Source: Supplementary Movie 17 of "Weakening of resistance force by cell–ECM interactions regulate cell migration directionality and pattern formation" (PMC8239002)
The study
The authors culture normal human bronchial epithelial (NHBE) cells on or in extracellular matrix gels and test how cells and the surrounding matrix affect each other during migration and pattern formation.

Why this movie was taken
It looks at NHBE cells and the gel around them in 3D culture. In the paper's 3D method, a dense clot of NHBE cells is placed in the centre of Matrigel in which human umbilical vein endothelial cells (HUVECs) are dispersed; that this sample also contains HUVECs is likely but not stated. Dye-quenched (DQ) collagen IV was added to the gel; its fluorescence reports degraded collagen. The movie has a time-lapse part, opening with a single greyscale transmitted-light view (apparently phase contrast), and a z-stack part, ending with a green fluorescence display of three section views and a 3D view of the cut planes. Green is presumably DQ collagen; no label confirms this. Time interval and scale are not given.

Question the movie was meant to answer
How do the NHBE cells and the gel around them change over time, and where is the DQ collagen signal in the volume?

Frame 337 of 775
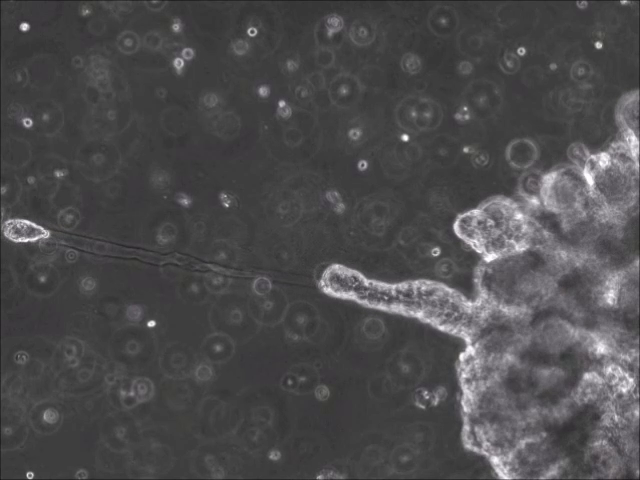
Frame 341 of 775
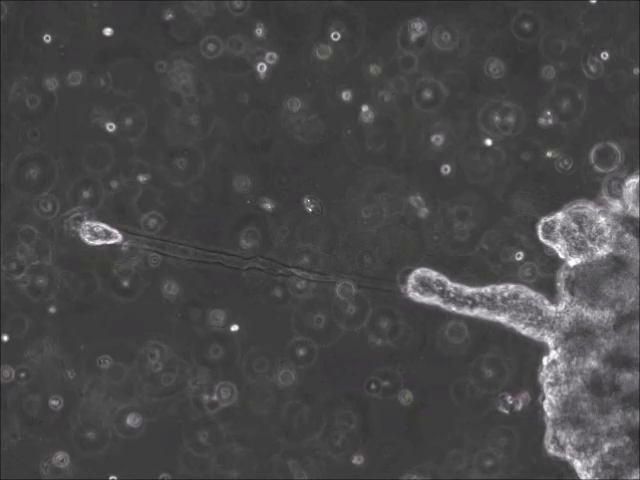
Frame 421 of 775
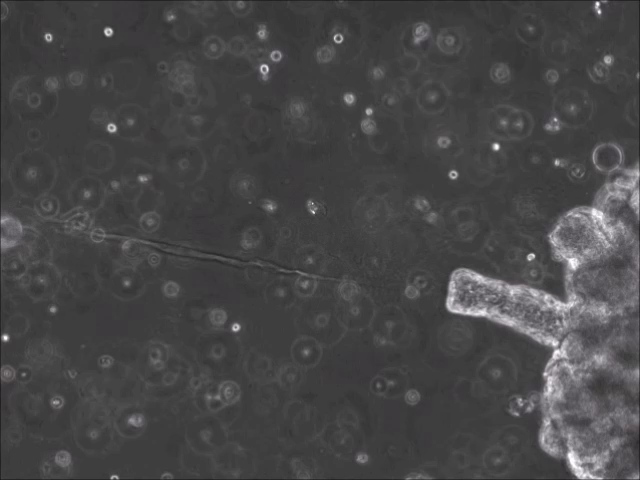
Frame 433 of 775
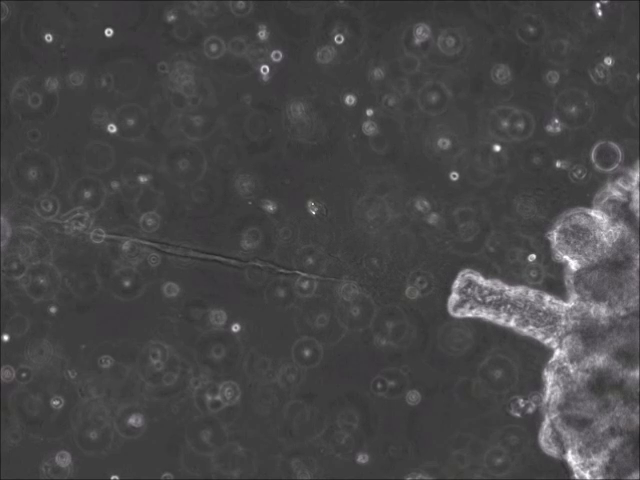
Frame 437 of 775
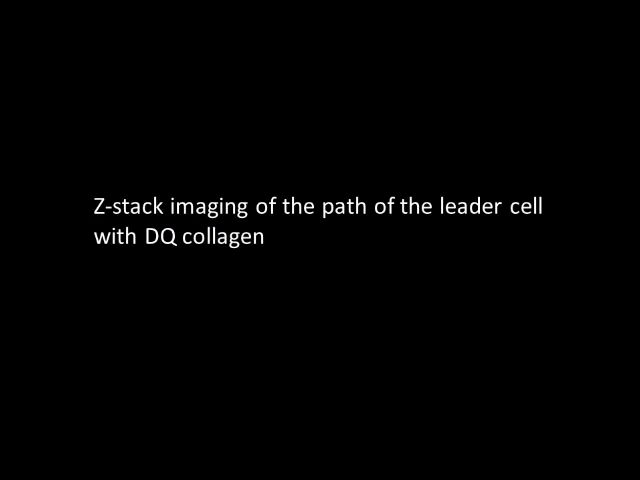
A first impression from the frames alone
The wide space vacated by the followers disappears, while the narrow leader track persists. Seen: as the column front retreats, no open wake is visible where the broader column stood, and the channel next to it fades, yet the outer paired lines left by the leader remain through frame 433. The z-stack shows only a thin seam on the tissue side (frames 625-661). Inference: the leader may fix its track by proteolysis or plastic strain, while the column merely dilates the gel elastically or stays stuck to it and drags the wall back. This would make the leader the cell that lastingly remodels matrix. The track changing depth near the column could mimic closure.

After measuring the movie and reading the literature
Leader's tunnel narrows too; wide wake not gone
In one branch, after a leading airway cell breaks away, its tunnel in the gel shrinks to about half its width, a faint paired track is also left where the followers stood, and a z-stack shows a wide dark region in front of them, so the proposed contrast between a lasting leader track and a vanishing follower space is not supported.

What could not be tested comes first: the cause of any closure, and whether the dark region described below is truly empty. Everything rests on one branch.

A thick column of bronchial cells with a single leader grows into Matrigel, thins and breaks; the leader moves on and the column shortens. The first reader saw the leader's track stay while the broad space left by the column vanished, and suggested that the leader alone remodels the gel for good.

The first half of the observation survives in part. After correcting a field jump of about 83 px at frame 341, no wall as wide as the former column (20-25 px) is seen in phase. Yet a fainter pair of lines runs up to the retreating front, about 14.5 px apart at frame 313 and 9 px at 403 at one position, before fading.

The contrast fails on the leader side. Its own walls draw together from 13-17 px to about 7-9 px at four of four clean positions. The track persists but loses about half its width. The leader had also passed through the region later left by the followers, so the two kinds of wall cannot be separated.

The z-stack shows what the first reader named as a possible refutation. In earlier planes than those cited, frames 537-613, a dark region lies in front of the column, down to 11-14 against 58, near the panel's dark floor. It is as wide as the column front in that stack and tapers into the seam. By the printed scale bars, the seam end lies about 210 um from the column, matching the blank gap in phase of about 206 um; the stack's timing is not given. I give about 50% that it is mostly open or gel-poor. Against this: no bright rim, diffuse first planes, a weaker halo beside the seam, and a width above that of the column in phase.

Some closure is real. The follower wake is already narrower than the column when first exposed, and far-flank landmarks move 2.4-2.7 px toward the axis and 3-7 px toward the clot, too little to close a column-wide space. In Movie 10, walls of one parted multicell strand remain for hours; Movie 16 shows no wide wake but is too coarse.

The paper reports the leader tunnel and its brighter border but, in what I read, not its narrowing. Lasting channels and partial elastic recovery are known from other gels. A sloped, partly closing common tunnel fits best; the leader-only claim is not supported.

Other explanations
R1, first reader's: leader fixes the track by proteolysis or plastic strain, column only dilates gel elastically. For: a leader track is still visible at 433 while the near lines fade; bright DQ patch beside the seam. Against: the leader track loses about half its width; the leader had already passed the near region before the movie starts, so leader-made and follower-made wall cannot be separated; wide dark wedge. About 8%.
R2: vacated space truly collapses as the column drags gel back, and the wedge is shadow, refraction or blur. For: landmarks move toward clot and axis; narrow wake on first exposure; a dark halo lies on the earlier-frame side of the seam too; wedge reaches the first planes and is wider than the column in phase. Against: measured convergence is about 5 px in total against a 20-25 px column; wedge (0.2 of background) is much darker than the seam halo (about 0.65) and has its clearest tapered outline in frames 577-601. About 27%.
R3: the wedge is gel with depleted or unreacted DQ signal. For: green is only presumed DQ; no bright rim. Against: near the panel's dark floor while much of the gel-tissue border is bright. About 12%.
R4: focus or depth only, no narrowing. For: sloped track; one HUVEC ring changes at about frame 355. Against: smooth narrowing of sharp walls at s=30-140. About 3%.

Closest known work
Nearest opened: PMC6175826 (passages): cancer cells in plastic gels leave lasting channels; similar channels remain 3 h after lysis and actin disruption. Same: whether a channel persists after the cell. Differs: single cells, other gel, a relaxation test. What is left as new here: only an unreplicated measurement that a bronchial leader's tunnel in Matrigel narrows by about half.
PMC8239002 (source, opened): same movie, reports the remaining leader path; no narrowing or follower wake in what I read.
PMC8115695 (opened, passages): mammary branches deform collagen mostly plastically, with partial release after cytochalasin D; no detached leader in the passages read.
PMC13768457 (opened, passages): spheroids pull matrix landmarks inwards while some protrusions retract; the passages do not describe a wake.
PMC3002372 (not opened, search result only): airway branching in endothelial-rich 3D culture.

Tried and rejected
Column-tip detection before frame 205 is unreliable because of the thin neck. Line pairs at s=45, 75 (one frame), 125 and s>=262 mis-pick neighbouring lines or rings and were not used. The seam minimum in a wide box mixes debris with lumen, so it gives no clean reference for an open lumen; a further hole reference was placed wrongly and gave no usable value. A speckle-density test for gel inside the wedge was planned but not run. Landmark bins with 3-5 points are weak, and one gave -8.4 px across in frames 307-337. Searches for papers comparing leader and follower wakes found none; the search is limited to titles and abstracts.

